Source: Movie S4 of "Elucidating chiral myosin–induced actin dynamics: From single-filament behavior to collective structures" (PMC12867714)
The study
The authors use in vitro motility assays with purified proteins, no cells, to study how actin filaments move on glass coated with the motor domain of a fast plant myosin, Chara corallina myosin XI (CcXI MD), alone and when crowded.

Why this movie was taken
It is one of a series with different amounts of actin. Unlabelled chicken skeletal muscle actin filaments (7.1 µM, the paper's "high actin density") plus a small fraction of fluorescently labelled filaments were bound to the myosin surface without ATP. Unbound filaments were washed away and ATP solution was then flowed in ("Bausch condition"). Bright signal is labelled actin; the myosin and most of the actin are not visible. After a title card, the movie joins recordings from different fields of view in the same chamber, to limit photobleaching: about 120–145, 480–550 and 1,350–1,450 s after ATP. The clock printed in the frames appears to be a recorder clock, not time after ATP. Played at 10× speed. Scale bar 10 µm.

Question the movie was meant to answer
How are the filaments arranged, and how do they move, at different times after ATP is added at this actin density?

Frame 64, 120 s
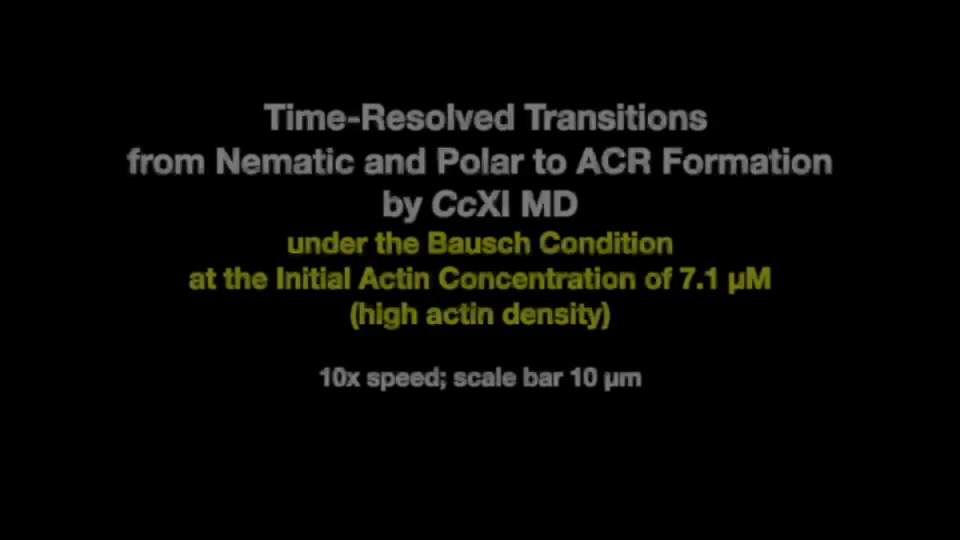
Here, purified myosin motors propel actin filaments across glass, with no cell to organise them. Chara myosin XI drives very fast cytoplasmic streaming in algal cells, where motors pull organelles along anchored actin cables; this assay inverts that geometry. Surface-held motor domains hydrolyse ATP and step toward each filament's barbed end, so the filament glides with its pointed end leading. Without ATP, the heads hold actin in rigor. Adding ATP lets them detach and cycle, releasing the filaments into motion.

At 7.1 µM loaded actin, filaments should meet neighbours constantly. Each collision can turn a filament, and repeated small turns could build collective order: nematic if filaments share an axis but run both ways, polar if they share a direction. The few labelled filaments act as tracers within a mostly unseen crowd, so their paths must reveal that order. The title also announces a later "ACR" state, an abbreviation it does not spell out, and the name suggests a ring-like arrangement.

This frame is only the title card, so it shows no actin and gives no evidence of the system's state. By the nominal 120 s after ATP, the motors should already be cycling and the filaments gliding, but that is expectation, not observation.

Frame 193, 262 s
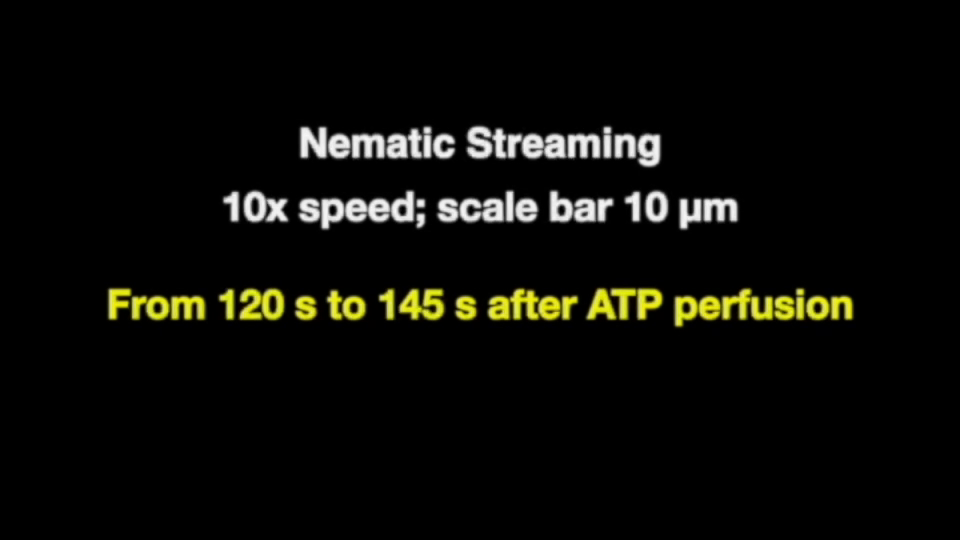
The actin has still not been shown, so nothing can yet be said from images about its order. The card names the first state "nematic streaming" and places it 120 to 145 s after ATP, so the nominal 262 s is not the age of the actin layer.

If the name holds, labelled filaments should run along shared local axes but in both directions. That would make sense early on: filaments presumably bound in rigor with mixed polarity, and gliding motors cannot flip a filament end for end. Glancing collisions could turn filaments either parallel or antiparallel, giving a common axis without a common direction. In living Chara, myosin XI drives streaming at tens of µm per second. Even if crowding slows gliding here, two minutes probably allows many encounters per filament. The test is whether neighbouring tracers pass in opposite directions along the same track.

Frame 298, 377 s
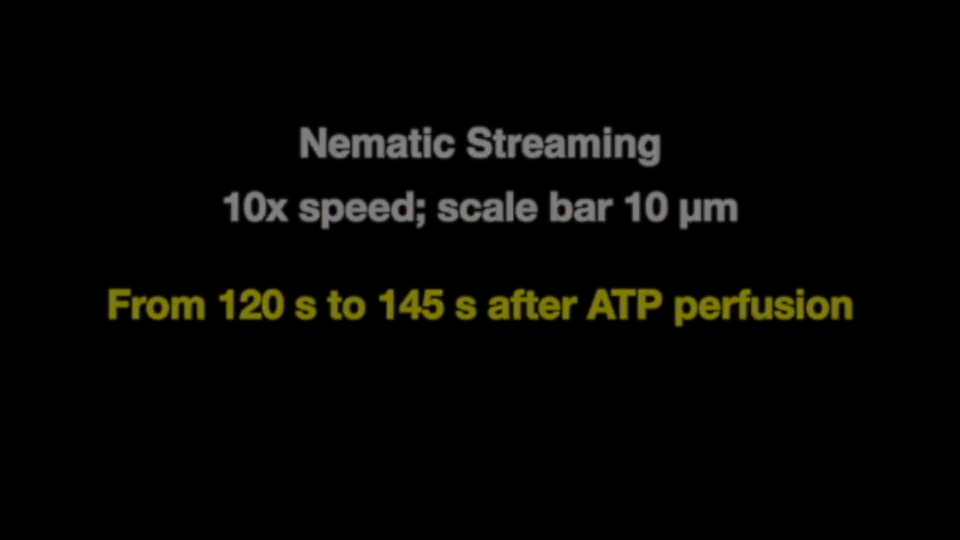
The actin layer is still unseen: only the caption for the first recording is shown, now fading out, so this interval adds no evidence about how the filaments are arranged or moving. None of the nominal time that passes here is ageing of the actin-myosin system; the recording about to begin should still show filaments roughly two minutes after ATP arrived.

One caution for reading it is that a shared axis among tracers would not by itself show that collisions aligned them. Filaments were loaded in rigor and the chamber was then washed and perfused, and flow can comb bound actin along the chamber before any motor steps. Flow-set order would probably give one axis across the whole field, whereas order built by collisions should curve and vary from place to place.

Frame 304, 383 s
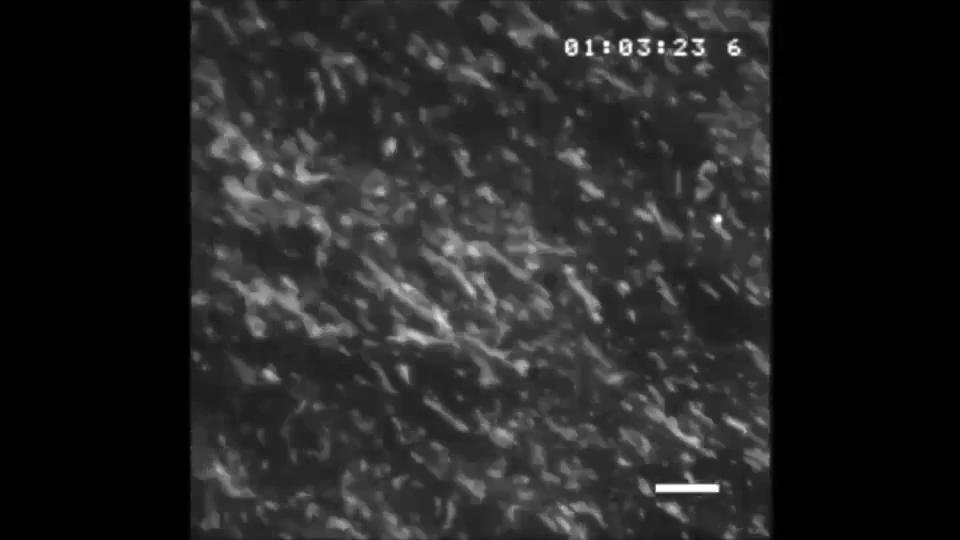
About two minutes after ATP arrived, the actin layer already has orientational order. Most elongated labelled filaments lie along one oblique axis across a field roughly 100 µm wide, many times the length of a typical filament. Tracers are only a small fraction of the actin, so their agreement suggests that the unseen crowd shares this axis, probably because packed filaments steer one another as the motors push them.

The order is incomplete: some filaments bend, cross their neighbours at an angle or curl up, as one near the right edge does. That would fit a layer still aligning, or one that collisions keep disturbing. The single broad axis does not exclude combing by perfusion flow.

Filaments range from pieces of 1 or 2 µm to about 10 µm or more, though this first view is soft and blurs their apparent length. One image of actin gives axis but not polarity, so two-way travel remains untested. Dark gaps may hold unlabelled actin.

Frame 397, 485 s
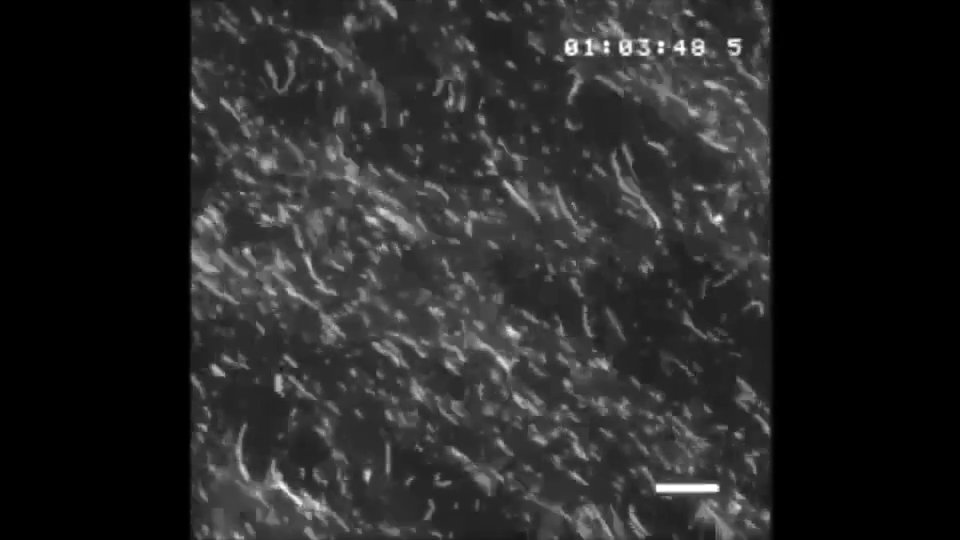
The filaments run both ways along their shared axis, which makes this a nematic state, but one heading already dominates. Over about 25 s on the recorder clock, filaments keep the same oblique tilt while gliding at roughly 2.2 µm/s. About four-fifths of the local patches with clear motion move mainly one way along the axis and about one-fifth mainly the other way. In some patches the two headings are almost balanced, so opposing filaments pass through the same neighbourhood.

Neither the alignment nor this imbalance grows during the recording, so the layer holds a steady pattern as its filaments are replaced; only one bright speck near the right edge stays put, probably stuck actin. Rigor binding or perfusion may have chosen the axis, but moving filaments probably need neighbours to keep them on it.

Tracers concentrate in loose bands along the axis, with sparser lanes between. In one such lane near the right edge, a long filament folds into a closed loop about 5 µm across and opens again within about 4 s. Such turns could let a filament change heading, though unlabelled actin there is unseen.

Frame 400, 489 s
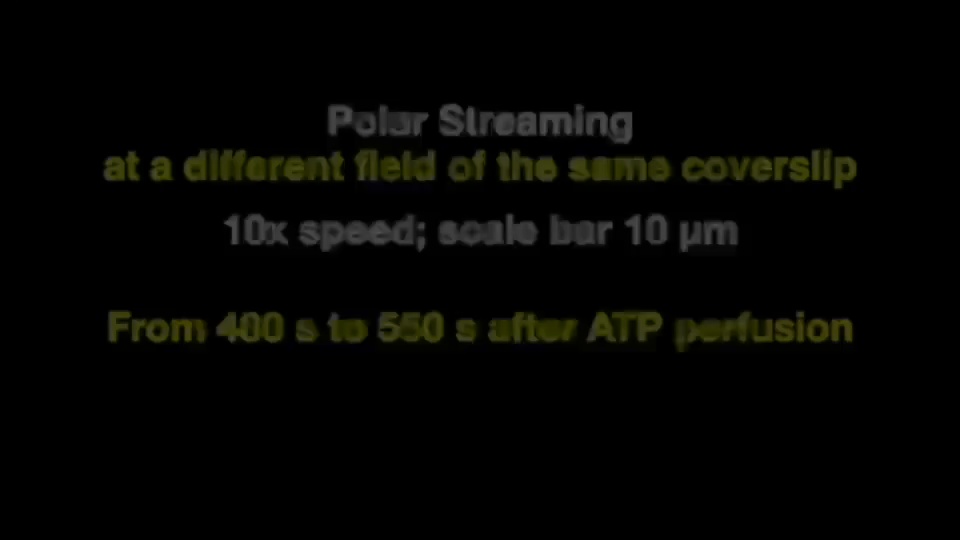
No actin is shown here: the first recording has ended, and a card names the next state "polar streaming", in a different field of the same coverslip, 480 to 550 s after ATP. The movie therefore skips several minutes, and any nematic-to-polar change happens out of view and cannot be followed in one patch.

If the name holds, nearly all neighbouring filaments should now share a heading, where at two minutes a minority still ran against the rest. Motors cannot reverse a filament's stepping polarity, but a filament can turn around by following its leading pointed end through a U-turn, as the looping filament at two minutes might have been doing. Filaments gliding the same way also stay together longer than opposing ones, so a local majority could probably grow into a one-way stream. Combing in rigor could set an axis but would hardly choose a heading, so one-way travel would point toward motor-driven sorting.

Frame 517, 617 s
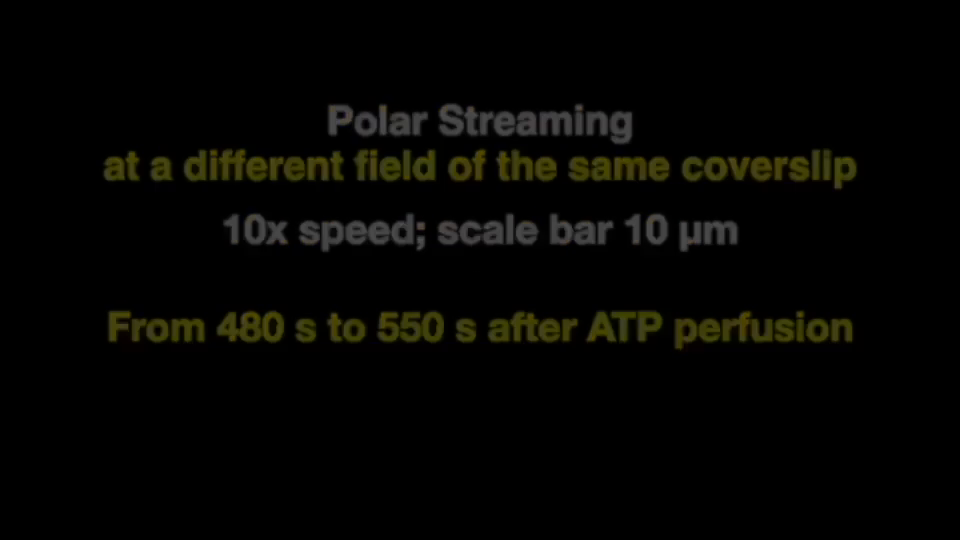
The actin layer remains unseen, because only the caption for the second recording is shown, so this interval gives no evidence about how the filaments are arranged or moving. The card still gives 480 to 550 s after ATP.

About 335 s of motor activity is therefore skipped after the first recording. At the roughly 2.2 µm/s seen at two minutes, a filament would glide about 0.7 mm in that time, probably meeting neighbours hundreds of times. Weak turning biases could add up over so many encounters, and in an actin motility assay with muscle-type motors, nematic bands and polar waves have been reported to turn into one another (PMC7749307).

Because the field is new, a difference from the first recording could reflect place as well as age. Polar order could also be local, with one-way streams lying beside others that run the opposite way.

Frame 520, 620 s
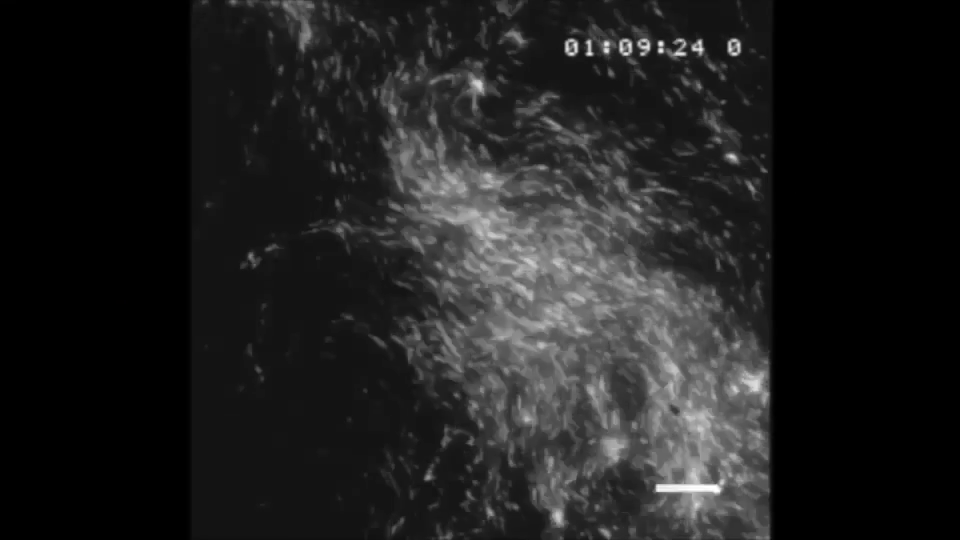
About eight minutes after ATP arrived, the labelled actin is very unevenly distributed. A dense stream, some 30 to 40 µm wide, crosses the field beside a large region almost empty of tracers. Filaments that travel together and recapture strays could probably build such a stream from a more even layer, but this is a new field, so uneven loading or detachment could also explain it, and unlabelled actin may still occupy the dark region.

Within the stream, neighbouring filaments share an axis that bends from shallowly oblique in its middle to steep in its lower part. A curving axis is what local steering by collisions should produce, and it weakens perfusion flow as the sole cause of order.

Most visible tracers are still only 1 or 2 µm long, about as at two minutes, so the view gives no clear sign that motors have broken the filaments in the meantime. One view cannot show heading, so polar travel remains untested.

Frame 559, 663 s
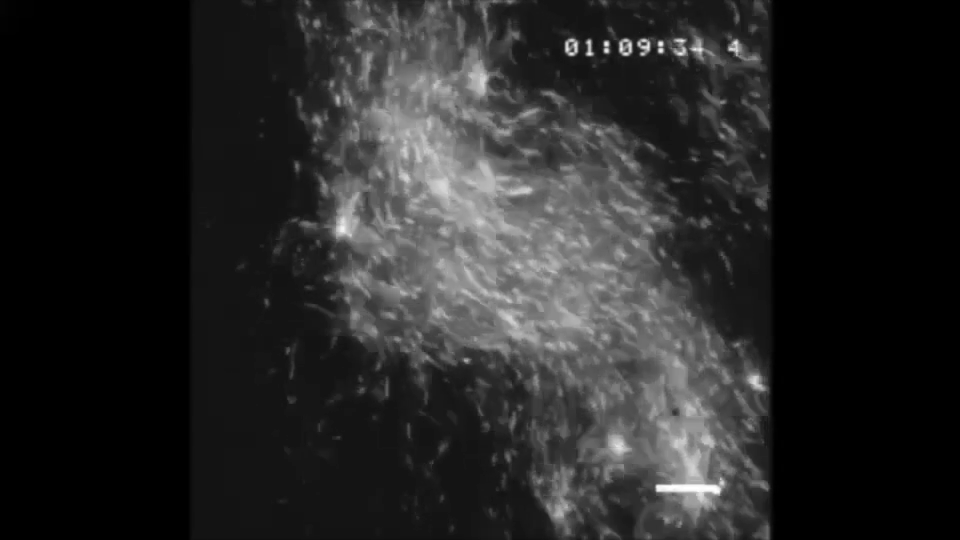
The stream carries one-way traffic: throughout it, filaments glide from the lower limb round the bend and on up the steep part, at roughly 2.4 µm/s, and no patch inside the stream moves against them. That is polar order, in contrast to the two-way traffic at two minutes.

The course of the stream also changes. In about 10 s on the recorder clock, its flank pushes roughly 10 µm into the tracer-poor region, steep filaments fill in above this bulge, and the stream's lower flank thins. Filaments entering the dark zone show that working motors probably line at least its border, so its emptiness more likely reflects where filaments travel than dead myosin.

The stream now bends twice, from steep to shallow to steep again. Filaments follow neighbours through each bend, and those that overshoot on the outside could push the bend outward, much as a meander grows. The boundary shifts at about 1 µm/s, slower than the filaments inside it glide. One bright spot on the advancing edge stays put and brightens, perhaps a snag where actin piles up.

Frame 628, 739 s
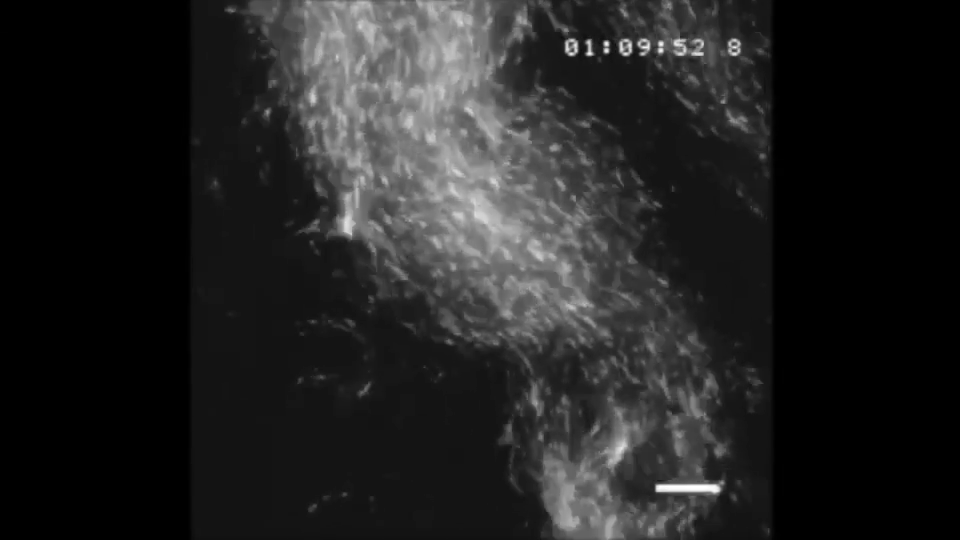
The stream keeps its overall course while its borders are redrawn, so its shape is a moving pattern of traffic rather than a fixed track. All the while its filaments glide the same way, up from the lower arms, round the bend and along the steep limb, at about 2.5 µm/s. Over about 18 s on the recorder clock, the bulge that had pushed into the tracer-poor region drains away, leaving a few scattered filaments. This weakens my meander idea, since the bend's outer edge retreated instead of growing. Filaments leaving the edge probably were not replaced once incoming traffic shifted.

Above, steep filaments now pack a fuller, more even stream. Below, two arms pass either side of a tracer-poor gap roughly 10 µm wide, and the arm nearer the empty region gains filaments. These arms lie upstream, so they are where traffic enters the bend.

The bright snag stays put with a short tail pointing up the steep stream, which is downstream. Filaments held there by their rear parts, with free leading ends pushed on by the motors, could give that shape, though the held parts are not resolved.

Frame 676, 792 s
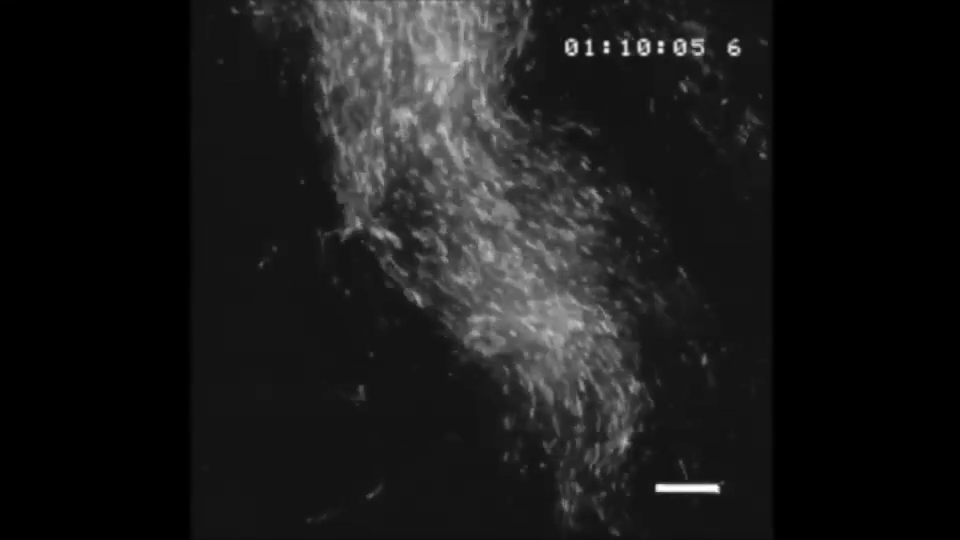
Less actin is entering the stream, so it narrows and loses its loose arms. Its filaments still glide one way, upward from the lower arms at about 2.6 µm/s. Over about 13 s on the recorder clock, filaments first fill the gap between the lower arms. The outer arm then drains, the lower stream shrinks from over 30 µm to about 15 µm wide, and the separate band beyond the empty lane also thins.

In the lower arms filaments run straight along the stream rather than slanting toward each other, and the labelled signal of the whole field falls by more than a third. Filaments gliding out of view faster than new ones arrive explain this better than recruitment into one busy path, although detachment or bleaching could contribute.

The first snag stays put while its bright tail waxes and wanes, then shrinks, suggesting that filaments are caught and later released. A second fixed spot, between the arms earlier, now lies on the opposite flank, so the stream moved past it.

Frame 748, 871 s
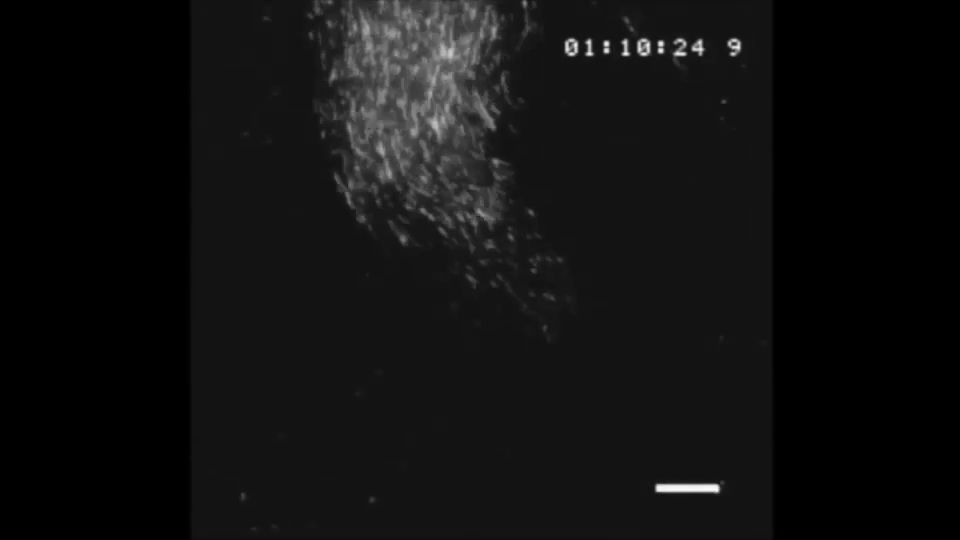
The stream is emptying from its lower, upstream end, so it now looks like a finite, moving swarm rather than a lasting road. Over about 19 s on the recorder clock, the lower limb thins out first, then the oblique middle, and the end of the dense actin retreats roughly 45 to 50 µm. The upper stream remains about 30 µm wide and packed with aligned filaments, while stragglers behind it still lie along the old course.

Filaments throughout the remaining stream glide up it at about 2.7 µm/s, and the dense end retreats at about 2.4 µm/s measured straight. The two agree well for a curved path, so the end is the swarm's tail gliding away with no followers behind it. Detachment is not needed to clear the surface, and bleaching alone should not do it, because the remaining tracers stay bright.

Filaments at the bend move obliquely and those beyond it steeply, so each follows the local course set by its neighbours. The stragglers blur the edge without running against the rest.

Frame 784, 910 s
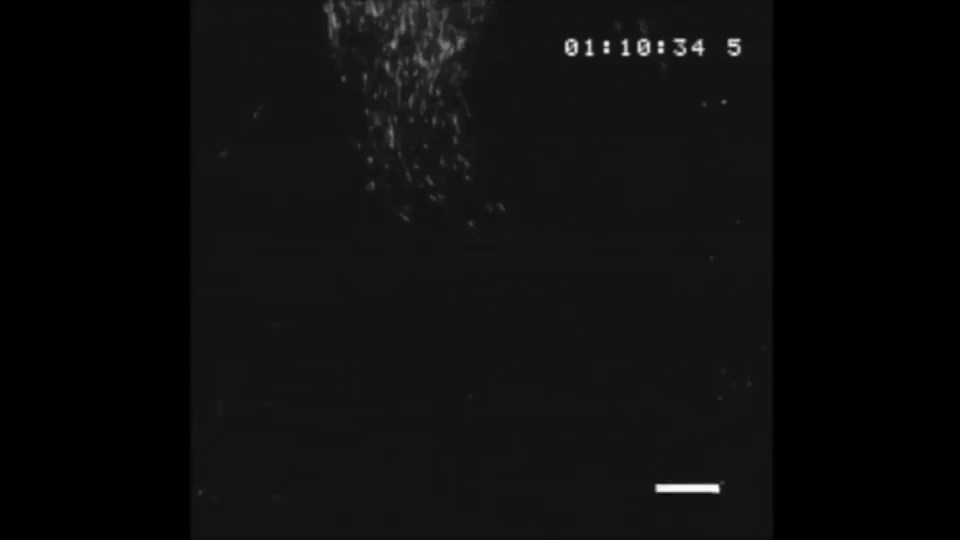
The swarm's tail is leaving the field. Over about 10 s on the recorder clock, the densely packed actin withdraws another 20 µm or so up the stream, thinning into scattered short filaments that still lie roughly along its curved course. The filaments themselves move the same way at just under 3 µm/s, so the edge retreats mainly because the last filaments glide on and none follow. Small differences in speed or path length probably stretch the tail into this sparse fringe.

The shared heading therefore lasts even where filaments have become sparse and meet few neighbours. Once filaments point the same way, little is left to turn them around, since each motor-driven filament keeps its polarity and only a turn can change its heading. The vacated surface stays nearly empty of tracers, though unlabelled actin may remain. The swarm's passing also shows how actin density at one place can collapse within seconds without the whole layer changing state.

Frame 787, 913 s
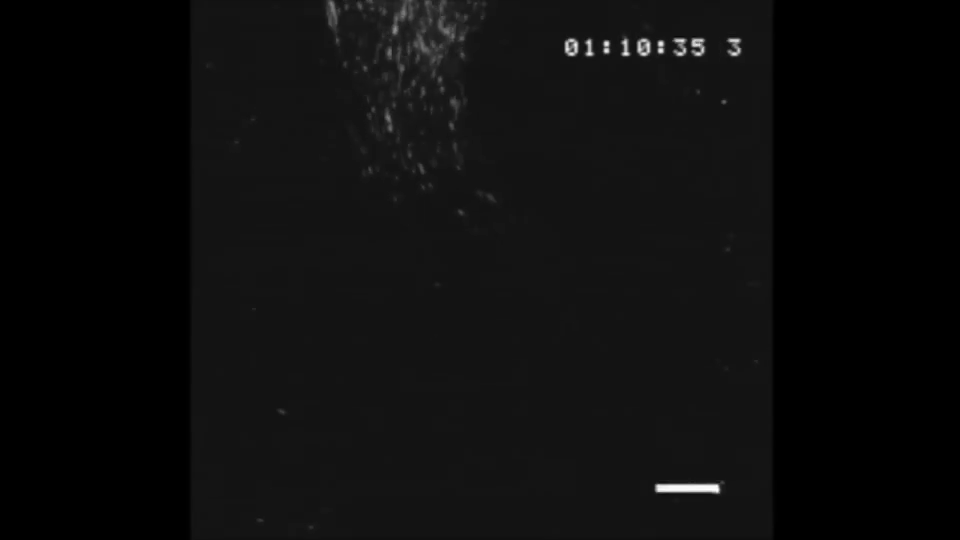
The tail filaments are still gliding up the stream together. Over about 0.8 s on the recorder clock, a recognisable group of filaments keeps nearly the same spacing while each advances roughly 2.4 µm. Those at the bend move obliquely and those further up move more steeply, so each follows the local stream axis. None that I can match moves the other way, so polar order reaches to the very end of the swarm.

The filaments glide at roughly 3 µm/s. That is far slower than streaming in living Chara, but crowding need not be the reason. The motor domain used here lacks the light-chain-binding neck that lengthens the full myosin's stroke, and in earlier assays it drove actin at 4.7 µm/s, while a full-length chimera reached 16 µm/s (PMC8872768). A spot outside the stream stays put and is probably stuck actin.

